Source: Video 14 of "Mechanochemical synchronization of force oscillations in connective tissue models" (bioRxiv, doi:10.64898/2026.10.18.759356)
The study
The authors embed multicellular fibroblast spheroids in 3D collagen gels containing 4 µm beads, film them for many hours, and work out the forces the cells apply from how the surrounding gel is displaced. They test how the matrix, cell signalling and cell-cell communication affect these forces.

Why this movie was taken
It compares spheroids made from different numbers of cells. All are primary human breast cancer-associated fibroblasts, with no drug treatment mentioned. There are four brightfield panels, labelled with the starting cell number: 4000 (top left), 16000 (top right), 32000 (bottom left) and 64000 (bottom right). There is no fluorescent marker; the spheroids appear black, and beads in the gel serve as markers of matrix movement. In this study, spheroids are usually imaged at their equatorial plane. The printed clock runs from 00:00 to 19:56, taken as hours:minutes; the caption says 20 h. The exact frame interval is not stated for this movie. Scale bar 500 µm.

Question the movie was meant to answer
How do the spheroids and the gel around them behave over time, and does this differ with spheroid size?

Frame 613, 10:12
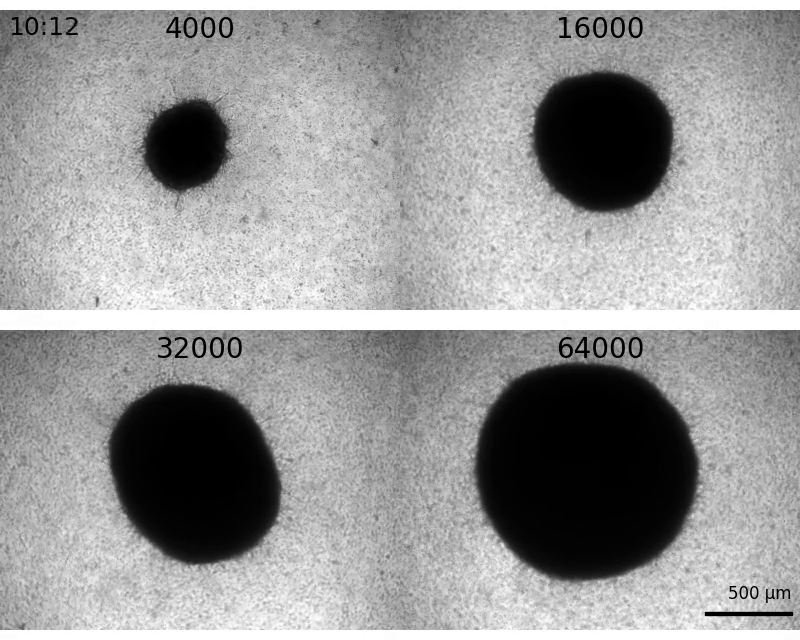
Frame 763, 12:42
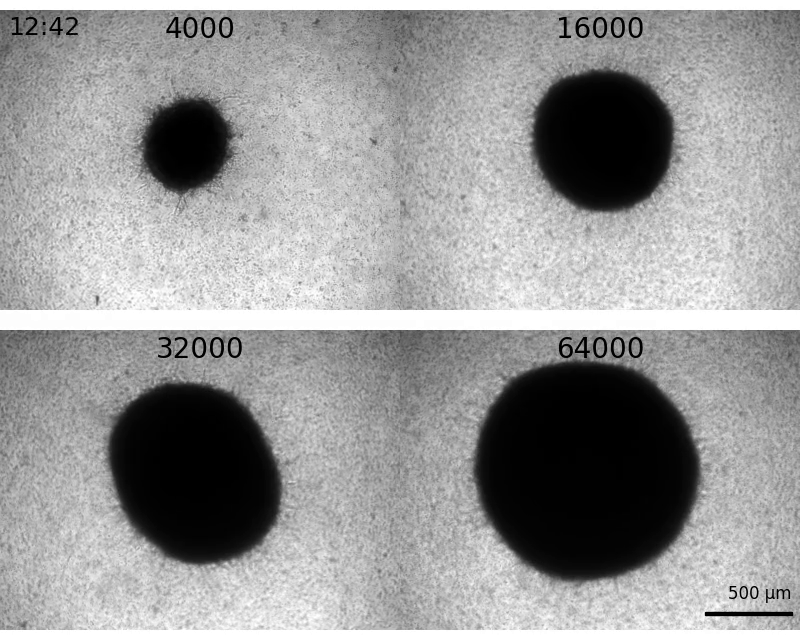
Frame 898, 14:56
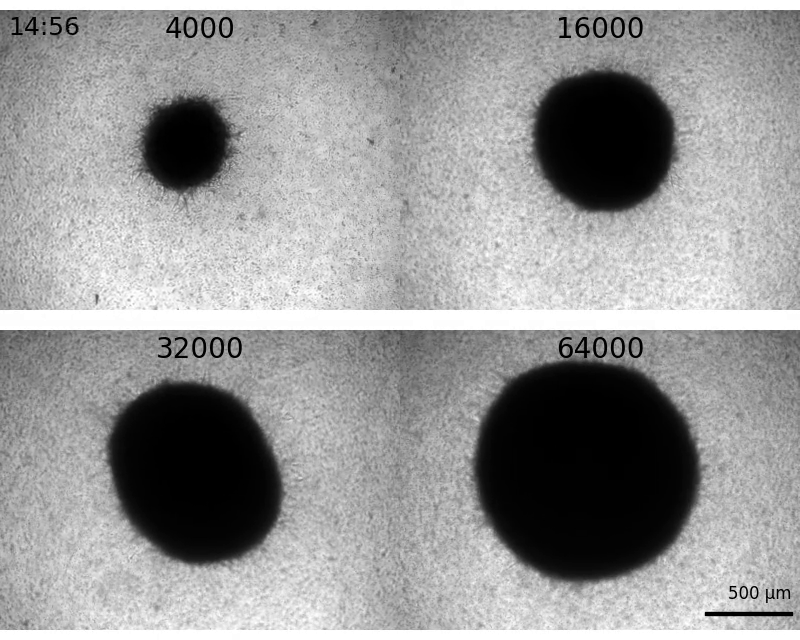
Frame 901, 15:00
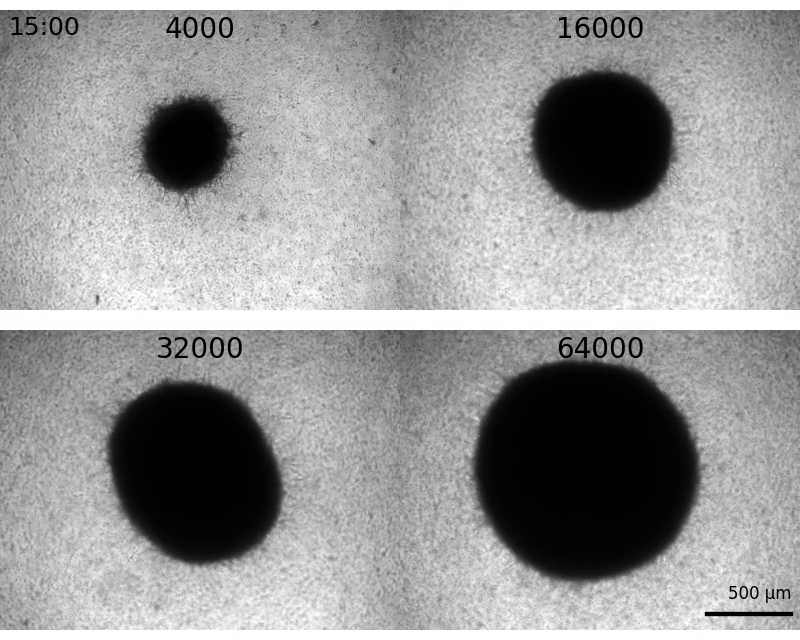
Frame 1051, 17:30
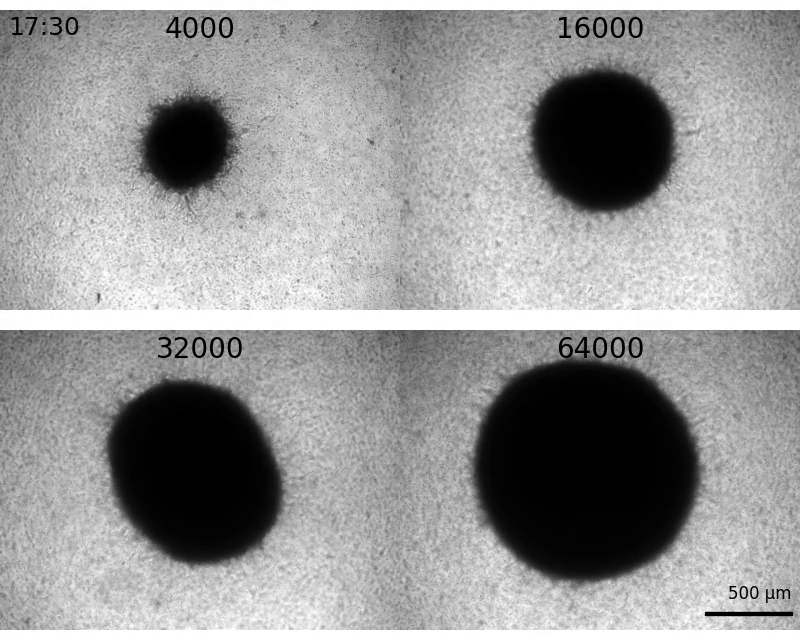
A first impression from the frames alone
Whole-spheroid pulses give way to a contraction wave that keeps circling one spheroid. My notes' bead tracking shows the 32000-cell spheroid pulsing as a whole (about every 16 min near 07:42). From about 10:00 the inward pull reaches successive sides in order, one lap per 10-11 min, about 0.3 mm/min around a roughly 3 mm rim. It persists, weaker, to the end. The contact sheets are too coarse to show this directly. In established excitable-media theory, a ring longer than speed times recovery time can hold a re-entrant wave, and a re-entrant wave runs faster than the pulses it replaces. The quickening from about 16 to 10-11 min fits that idea. Inference: the fibroblast collective behaves as an excitable contractile tissue that passed from global firing to re-entry. This is also the most clearly elongated, flat-sided aggregate, so uneven curvature or a local block might have broken the symmetry. One spheroid, one plane.

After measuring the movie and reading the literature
Contraction wave circles a fibroblast ball for hours
After about nine and a half hours of pulsing as a whole, a ball of 32,000 human fibroblasts switches to one contraction wave that circles its edge about every 10 minutes, always the same way, until the film ends; of the four balls filmed one other does this, a switch the authors already report, and there it runs the opposite way.

Why these spheroids change behaviour is untested here: no reset, cut, recovery-time or calcium measurement can be made from this film. What is seen is firm in one spheroid and repeated in one other, 2 of the 4 filmed.

Fibroblast balls in collagen tug on the gel in pulses. The first reader claimed that the 32,000-cell ball stops pulsing as a whole and instead carries one wave round its rim. It does. Whole-rim pulses fade between about 540 and 600 min. From then the motion reaches successive sides in order, counter-clockwise, every 10.7, then 10.0, then 9.6 min, for about 64 laps without reversal. Its phase winds once round the rim in 6 of 6 windows, but not before the switch. The authors' own displacement colours, sampled each minute in SI Video 17, show the switch at about 570 min. Other panels do not share the motion.

A circular swing of the whole ball would also wind once, and it is certainly mixed in: the motion decays little outward, the far field co-rotates, and the radial second harmonic is mostly unlocked. Against a swing alone, the tangential second harmonic travels with the wave and is phase-locked to it only after the switch.

The phenomenon is not new to the authors. SI Video 18 and ED Fig. 18 show a 16,000 spheroid changing after about 18 h from pulses to a peripheral travelling wave. The 32,000 is a second, earlier case, missing from the kymograph figure.

Putting the two together adds something. The 16,000 runs clockwise, the 32,000 counter-clockwise. Laps of about 8 min on a 2.5 mm rim and 10 min on a 3.1 mm rim both give about 0.3 mm/min, below the paper's pulse-wave speeds. Two points can agree by chance. A slower wave that repeats more often is what re-entry gives in cardiac rings, so re-entry is my preferred reading, at about 60%. Against it, the 64,000 spheroid has the longest rim but showed no sustained rotation, the 32,000 lap time drifts, and one plane cannot tell a ring wave from a spiral on a sphere. A twisted state of coupled oscillators remains possible.

Two parts of the first reading need correcting. The interval had already shortened to about 12.4 min before the switch, so the final step is small here, though large (20 to 8 min) in the 16,000. And elongation is not required, since the 16,000 is nearly round. Separately, SI Video 16, labelled 32,000, matches the 64,000 of SI Video 17 (r = 0.999).

Decisive tests: cut the rim, apply a local reset stimulus, and image calcium in light-sheet volumes of replicate spheroids.

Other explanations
1. Coupled oscillators locked in a twisted phase state, without re-excitation: about 25%. For: the cells already oscillate. Against, weakly: similar speed on two rims and the sharp 20 to 8 min drop in the 16,000. Not separable without a cut or reset.
2. Periodic circular swing of the whole spheroid: certainly contributes, since unbalanced pull makes the body recoil, and m=1 alone cannot tell them apart. As sole cause about 8%. For: dominant m=1, slow or no outward decay, far field co-rotates, radial second harmonic mostly unlocked. Against: co-rotating, locked tangential second harmonic and narrow oblique bands in the authors' PIV.
3. A fixed pacemaker with overlapping fronts, as suggested for the 64,000: about 5%. It predicts V-shaped fronts with winding 0, unlike the 32,000 after the switch.
4. Stage drift, vibration or codec: about 1%. Incoherent between panels, survives with and without subtraction.
5. Aliasing: about 1%; onset checked at 1 min, later laps only at 2 min.

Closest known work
Nearest: PMC13738475 (the source preprint, opened by DOI). It reports the same switch in a 16,000 spheroid. Left as new: a second, earlier case at 32,000, its 64 one-way laps, the opposite direction, and the similar rim speed.
PMC7070090 (opened, passages): rings of human stem-cell cardiomyocytes spontaneously hold re-entrant waves, faster in rate and lower in wave speed than non-re-entrant rings. Same logic; differs in being electrical, at Hz, in a true ring, and there speed rises with diameter.
PMC12395394 (opened, passages): vertex model of stretch-activated contraction giving self-sustaining waves and spirals. Theory of flat tissue; no switch from global pulses to rim circulation in the passages read.
PMC7031392 and PMC4057197 (not opened, abstracts only): theory of circulating waves in cardiac rings; contraction patterns in Physarum droplets.
My searches returned no other fibroblast circling wave.

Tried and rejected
- The phase-randomised p-values for chirality were degenerate, because chirality is fixed by the spectrum; not used. Replaced by winding number, harmonic locking with a shift null, and other panels.
- Radial m=1 missed the 16,000 rotation in the main movie (net +1.1 laps, chirality +0.62). Only the tangential signal recovers it: +12.1 laps, 8.5 min, chirality +1.00, matching SI Video 18.
- 64,000 panel: radial chirality -0.80 and -0.76 at 300-560 min suggested rotation. SI Video 17 gives winding 0 and two-armed zigzag fronts at 300-600 min, and this panel lacks top sectors. After 600 min I have only my own estimate (tangential 0.13, 0.20, then 0.77 at 1095-1198 with 29.9 min net per lap), so a weak late rotation is not excluded.
- SI Video 16 first looked like a second, rounder 32,000 spheroid; it is the 64,000, so no replicate.
- Elongation as the necessary cause: not needed, given the round 16,000.

